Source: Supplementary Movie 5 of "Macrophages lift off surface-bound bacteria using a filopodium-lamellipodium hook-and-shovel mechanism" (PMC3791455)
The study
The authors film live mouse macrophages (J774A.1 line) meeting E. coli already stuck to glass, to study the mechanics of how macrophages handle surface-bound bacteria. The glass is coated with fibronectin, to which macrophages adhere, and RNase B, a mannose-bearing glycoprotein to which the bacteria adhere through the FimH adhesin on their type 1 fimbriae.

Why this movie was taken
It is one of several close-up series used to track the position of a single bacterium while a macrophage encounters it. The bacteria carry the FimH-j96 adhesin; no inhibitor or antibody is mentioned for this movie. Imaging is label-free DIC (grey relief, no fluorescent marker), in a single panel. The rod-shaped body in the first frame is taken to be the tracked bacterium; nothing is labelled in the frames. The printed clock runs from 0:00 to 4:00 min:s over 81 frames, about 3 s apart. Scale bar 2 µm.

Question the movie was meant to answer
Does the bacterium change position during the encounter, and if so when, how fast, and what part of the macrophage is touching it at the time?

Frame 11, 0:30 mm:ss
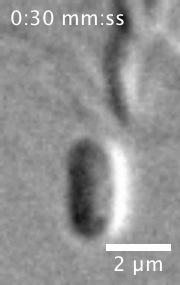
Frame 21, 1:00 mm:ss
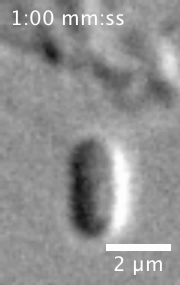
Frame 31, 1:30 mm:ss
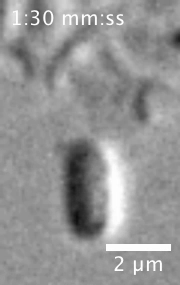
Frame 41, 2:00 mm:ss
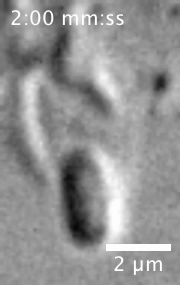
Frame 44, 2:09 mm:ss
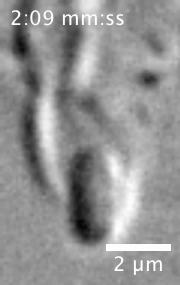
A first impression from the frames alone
The anchored bacterium is displaced by the first lamellipodial contact, then largely springs back. Frames: from 1:06 to 1:18 the rod slides about 0.2 µm away from the macrophage. It then tilts by up to about 7° while a fold lies along one flank, and most of both changes relax by 1:30 as the fold withdraws. Established: type 1 fimbriae have coiled shafts that uncoil under load and recoil, and the FimH-mannose bond strengthens under force. Inference: the macrophage loads an elastic tether bed without breaking it, so a failed push stores energy that returns the bacterium to its place. An anchor that resets after each probe would oblige the phagocyte to hold its load rather than pulse it. Withdrawing membrane pulling the rod back would look similar.

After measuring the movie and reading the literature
Macrophage edge nudges anchored bacterium, which swings back
Before a macrophage swallows an E. coli rod stuck to glass, its advancing edge shoves the rod by about 0.15 µm and swings its near end by about 0.4 µm, and most of this reverses over the next 12-15 seconds as the edge draws back, although this movie cannot show whether the bacterium's anchor or the retreating membrane brings it back.

First, what is not tested. No frame shows the bacterium clear of membrane while it returns, no force was measured, and the deciding controls (labelled membrane, fixed fiducial, uncoiling-defective fimbriae) do not exist in these movies. So the movement is established and its cause is not.

A phagocyte that wants a bacterium off glass must break many bonds. Here the E. coli rod is almost still for a minute. As a lamellipodium returns, the rod slides about 0.13-0.15 µm away within about 9 s. A fold then lies along its right flank and the near end swings about 0.4 µm away from the fold while the far end barely moves sideways: a pivot of 4-7 degrees, depending on method. By 1:30 tilt and axial shift have nearly gone, but about 0.13 µm of sideways shift remains. Synthetic motion is recovered and the fold pasted on a still rod gives almost no false tilt. Drift cannot rotate a rod, though it contaminates the axial values.

A second swing follows at 1:36-2:09; its tilt reverses when a fold arrives on the opposite flank, and its axial shift stays. In Movie 1 the paper's bact. 1 tilts 4.4 degrees on lamellipodial contact, returns to 1.5 and tilts again, while an untouched rod stays still. I repeated this with the touched end masked; the tilt held, but its 0.2 µm sideways shift did not return. Thus tilt returned, fully or partly, in 2 of 2 reliably tracked rods under lamellipodial contact, and both kept some displacement. Movie 4 rocks mostly under filopodial or thin contact; Movie 6, touched by a filopodium, does not rock.

The first reader proposed springs that reset the rod. A compliant anchor fits. A full reset does not. The return runs in step with withdrawing membrane, whose signal beside the rod never falls to its earlier level, so membrane pull and passive recoil are about equally likely. Uncoiling is unnecessary at this distance. That the phagocyte must hold its load is untested.

The paper plots this movie as scalar far-pole displacement, where the event is lost in scatter; a later bump and fall is plotted without comment that I found. Figures 1, 4 and 7 do not show the rocking. The nearest known result is PMC3683016: pilus-anchored E. coli displaced by flow and returning at about 10-40 nm/s, against 9-23 nm/s here. Lamellipodia pushing a spring-held bead is known for neurons. What remains new is small: the load is a phagocyte's edge, and the rod pivots and partly returns.

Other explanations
1) Attached, retracting membrane pulls the rod back (about 0.45 as main cause of return). For: simultaneous with withdrawal, towards the cell, membrane still present. The fold withdraws to the upper right, which fits both the axial and the rightward return. Not excluded by any test here.
2) Passive recoil of the tether bed (about 0.4 as main cause). For: near-return to the earlier pose; pili recoil is known. Against: incomplete resets listed above; no membrane-free interval.
3) Uncoiling and recoiling of fimbrial shafts specifically (about 0.1, a subset of 2). Untested; published uncoiling needs about 50 pN per pilus. Leaning or pivoting of roughly 1 µm tethers would suffice for 0.2-0.4 µm.
4) Stage drift (about 0.03 for the whole event). Explains slow axial wander of 50-90 nm; cannot tilt a rod reversibly.
5) Optical distortion by the fold (about 0.05). Pasted fold gives 0.2 degree; masked tracking in Movie 1 agrees. A thin sheet over or under the rod, or a small out-of-plane tilt, is not excluded.
6) Second-excursion tilt reversal is a push by the opposite fold: left-flank membrane signal rises from 8.7 to 33 in frames 39-44. It is not recoil evidence.

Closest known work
Nearest: PMC3683016 (opened, passages): E. coli held by type 1 pili shift under flow by up to microns and move back nearly to the start when flow falls. Same: pilus anchor, displacement and return, return speed of the same order. Differs: fluid load, no phagocyte.
PMC3791455 (source, opened): same movie, spring idea for filopodial hooks, no reversible tilt reported.
PMC2034605 (opened, passages): growth-cone lamellipodia push trapped beads, which return when pushing stops, often in under 1 ms. Differs: optical trap, neurons.
PMC5491521 (opened, passages): adhering cocci on many elastic tethers that detach and re-attach. Differs: thermal nanometre motion, no cell.
Left as new: only that the load is a phagocyte's edge and the response is a partly reversible pivot.

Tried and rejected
Full-rod registration in the main movie (9.0 degrees at frame 27, residual up to 19; fold contaminates the bright flank). Bottom-left rod of Movie 1 as fiducial (cut by frame edge, jumps at frame 33). Lower-centre rod of Movie 1, called b1 in a check and not the paper's bact. 1: an apparent 200 nm push and return, but residuals of 17-27, not counted. First full-mask track of the centre-left rod gave return to -0.9 degree; the masked repeat gives a less complete -1.5, which I use. Movies 2 and 3 viewed, not tracked.

